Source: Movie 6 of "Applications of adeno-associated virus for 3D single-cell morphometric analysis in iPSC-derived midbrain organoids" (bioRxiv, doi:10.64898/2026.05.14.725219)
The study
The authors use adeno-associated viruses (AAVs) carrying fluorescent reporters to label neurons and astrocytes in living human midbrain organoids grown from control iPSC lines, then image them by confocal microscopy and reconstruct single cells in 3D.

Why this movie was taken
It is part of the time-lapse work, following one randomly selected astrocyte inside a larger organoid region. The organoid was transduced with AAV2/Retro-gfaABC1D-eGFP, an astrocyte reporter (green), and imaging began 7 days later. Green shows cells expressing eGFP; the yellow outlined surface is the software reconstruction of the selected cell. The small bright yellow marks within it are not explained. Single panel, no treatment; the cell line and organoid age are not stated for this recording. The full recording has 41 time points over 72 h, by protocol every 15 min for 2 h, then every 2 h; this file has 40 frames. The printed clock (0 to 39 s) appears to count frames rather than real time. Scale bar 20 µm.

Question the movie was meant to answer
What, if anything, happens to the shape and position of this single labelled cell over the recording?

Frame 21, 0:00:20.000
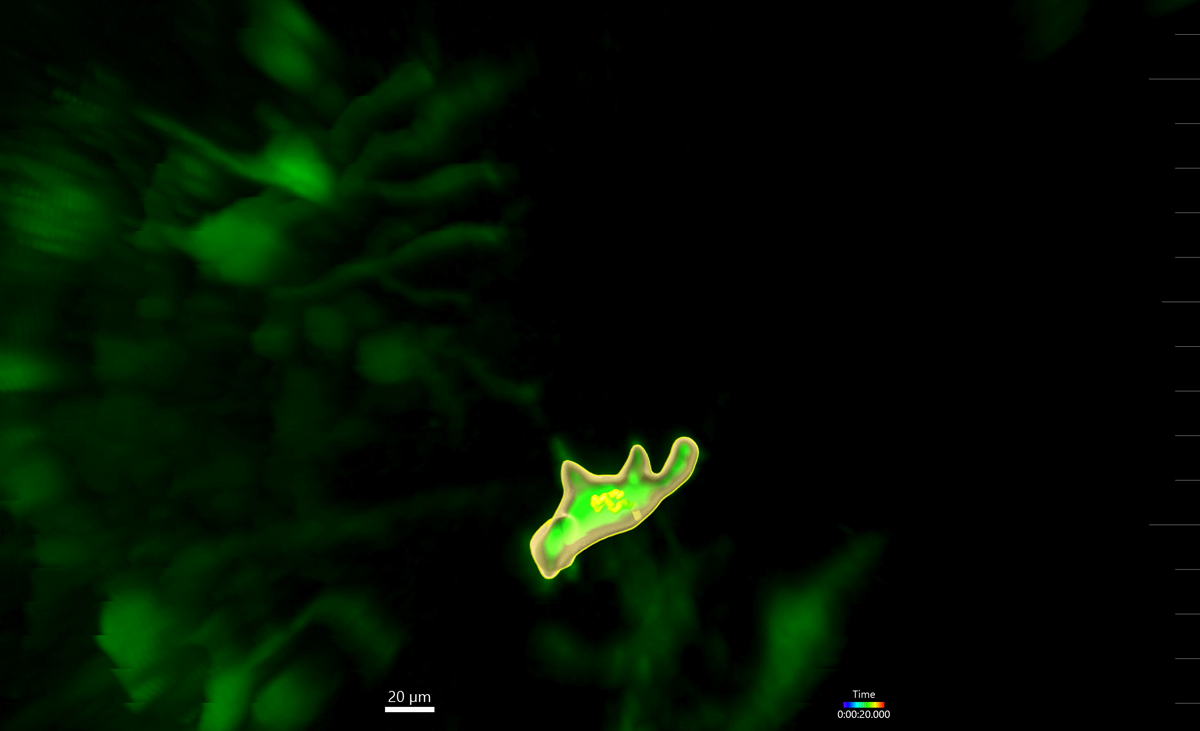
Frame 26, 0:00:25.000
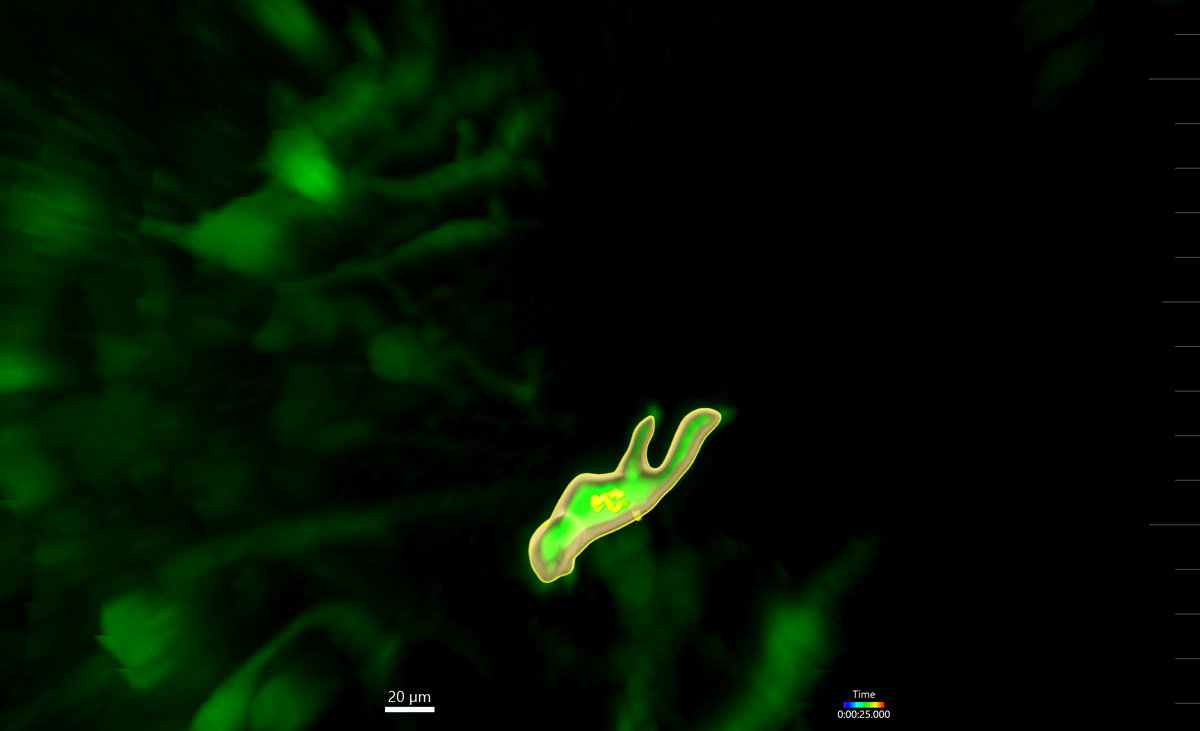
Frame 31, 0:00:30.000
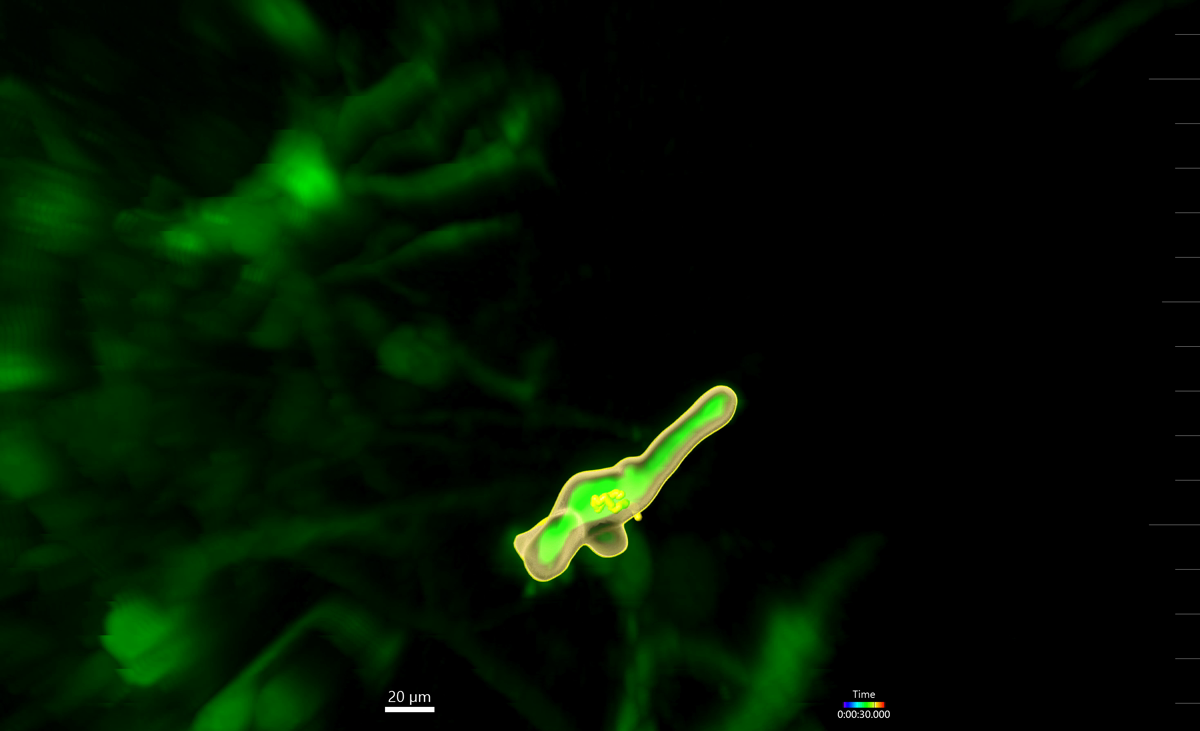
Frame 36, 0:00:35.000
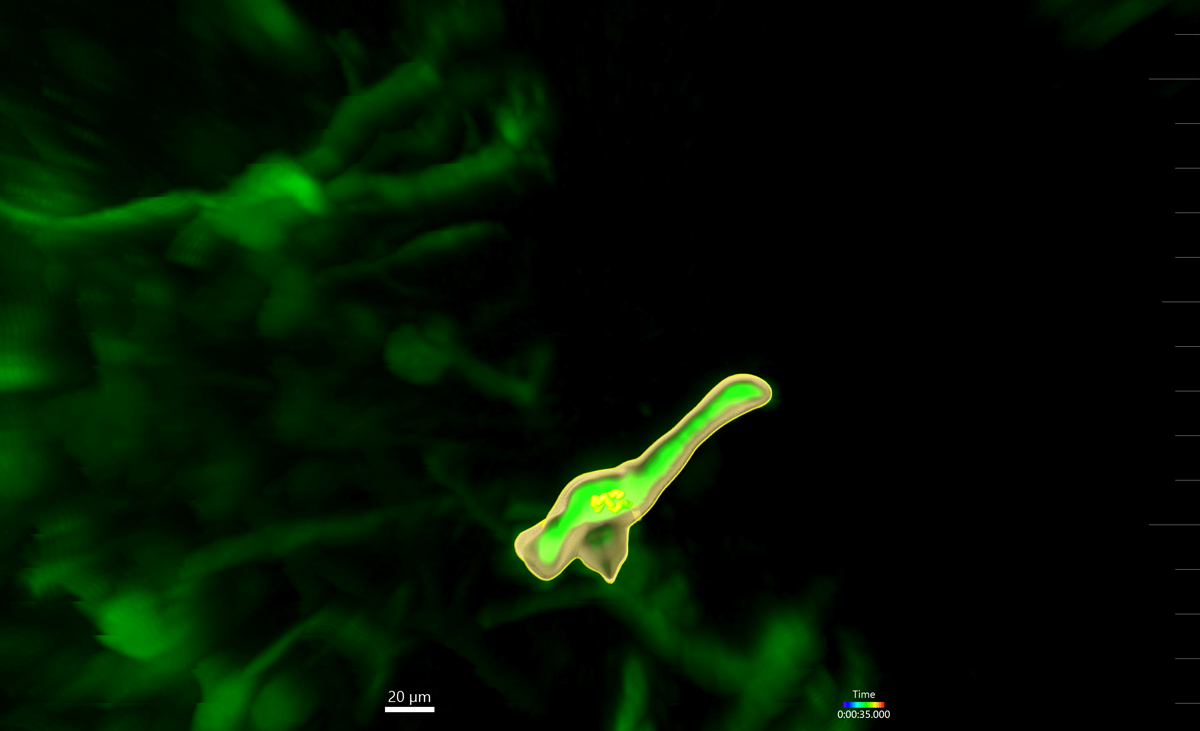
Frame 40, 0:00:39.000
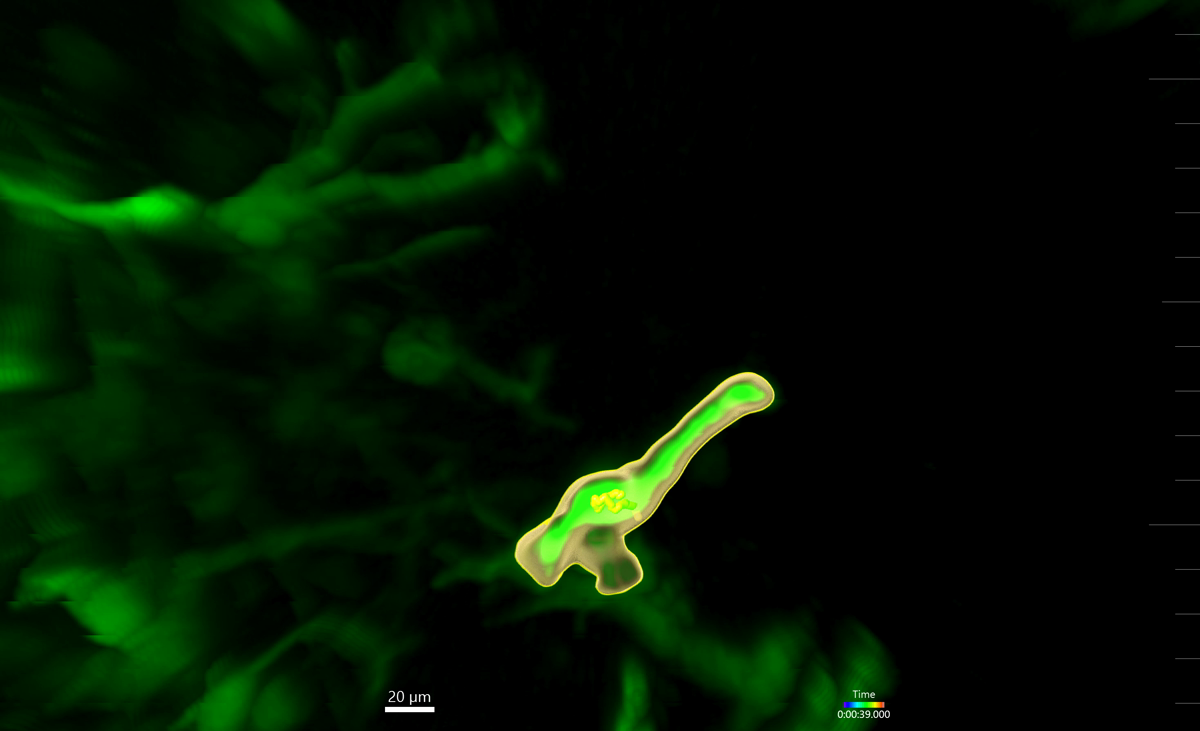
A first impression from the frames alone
Bright cell body slides inward along a newly formed long process, past the dim cell it sat against. Seen: a long process forms toward the organoid interior over about frames 32-34. The bright body then travels roughly 50-60 µm along it by frame 40, while the branched dim structure and the selected cell stay put, so drift does not explain it. The order along the axis also appears to swap. The bright body starts on the free-edge side of the dim body and ends on its inner side. Known: extending a leading process before soma translocation is typical of migrating neurons and some progenitors. Inference: either one cell passes over another, or the two are one cell whose eGFP-rich soma leaves a branched trailing arbor behind. Inward travel, away from the open space that most visible processes enter, is unexpected.

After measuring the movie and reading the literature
Labelled cell body migrates along a new process
In a living human midbrain organoid, one cell labelled by an astrocyte reporter grew a long process and then moved its body about 60 µm along it in roughly 8 hours, apparently passing a dimmer branched neighbour whose branches stayed in place.

What could not be tested comes first. There is no z-stack, second colour or cell marker here, so cell identity, ownership of the branched arbor and mechanism are open. What follows is one event in one organoid.

The movie follows one outlined cell whose body hardly moves, but a brighter event happens beside it. Up and to the left sit two reporter-positive bodies, a compact bright one and a larger dimmer one, seen as separate objects from the first frame. From about frame 15 the bright cell shows changing processes; an up-left one is lost over frames 21-24. In frames 33-34 a persistent process forms toward the labelled tissue on the left. The soma then follows: about 64 µm over frames 31-40, of which 59 µm in the last four intervals, about 7 µm/h if intervals are 2 h. The kymograph shows one unbroken track, and the arbor shifts by half a pixel or less. Figure 7A, a projection of the same recording, shows about 50 µm of this shift between 62 h and 72 h.

The observation is confirmed, with one correction. The arbor stays put, but the lower-left part of the dim body falls from 100 to 59 grey levels from frame 33 on, so that body reshapes or shifts.

The interpretation left two options. I favour two cells, one passing the other, at about 68%. When the bright soma leaves, its old site darkens about fourfold, while the arbor and upper residual keep their intensity and a dip opens between them. Against this, branches seem to meet the bright body in frames 30-37, part of the dim body darkens, and the dip is not empty. The one-cell reading stays at about 25%. The claim that inward travel is unexpected is weak: direction-changing movement is described for mouse astrocyte progenitors, and 'inward' is uncertain in projection.

Process-then-soma movement is seen in one other cell, the blue cell of Movie 5, whose late burst is plotted in Figure 7B. The other selected cell extends a process without its soma moving. The paper says astrocytes move and change shape; this cell is in Figure 7A but unmarked.

The behaviour is known: in neurons (abstracts), mouse astrocyte progenitors and, before division, human outer radial glia. No division is seen, but the movie ends with the body still moving. The authors concede the promoter may not be exclusive. I score it as a real single case of a known kind.

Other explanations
1) One cell whose soma leaves a branched trailing arbor: about 0.25. For: branches converge near the old soma; part of the dim body darkens as the process forms. Against: two bodies from frame 1, arbor intensity unchanged, dip between them.
2) Mitotic somal translocation of an outer-radial-glia-like cell: 0.05-0.1 (a mechanism, can overlap with two cells). For: a long move along a process. Against: spread over 4 intervals, no rounding or division by frame 40; the movie ends there, so not refuted.
3) Immature neuron with off-target reporter, as a matter of identity: perhaps 0.3. Untested.
4) Drift, camera motion or a body entering from another depth: under 0.05. Some of the motion may be along z.
5) Rendering artefact: under 0.03 for the translocation. Streaky fragments in frames 30-33 are probably artefacts, so details of the process in those frames are not relied on.

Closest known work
Nearest opened: PMC9630450 (passages): mouse cortical astrocyte progenitors extend a leading process and migrate erratically or along vessels, changing direction; movement above 10 µm/h was analysed. Same: glial-promoter cells, leading process. Differs: mouse slices and embryos, fate identified. Left as new: one instance in a human midbrain organoid, with apparent passage past a neighbour.
PMC7467727 (passages): human oRG soma jumps along the primary fibre before division. Differs: cortical, divides.
PMC13368796 (passages): AAV-labelled interneurons and OPCs tracked in human forebrain assembloids. Differs: cell types, soma centroids only.
Abstracts only: PMC11790904 and PMC7490296, leading process then soma translocation in neurons; PMC3522601, soma translocation in Schwann cells.

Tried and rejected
Drift: rejected, arbor static. Fade-out and reappearance: rejected by the continuous kymograph. Perspective-only motion: made unlikely by Figure 7A. Movie 4 as an independent view: approximate landmark matching put the body just below its frame; long processes at its lower edge in frames 37-40 could not be assigned. Movie 7: plots only. 'Dim body unchanged': rejected for its lower-left part, which darkens. A first registration script failed and was rerun. Seven literature searches returned no report of this behaviour in midbrain organoids; a limited test.

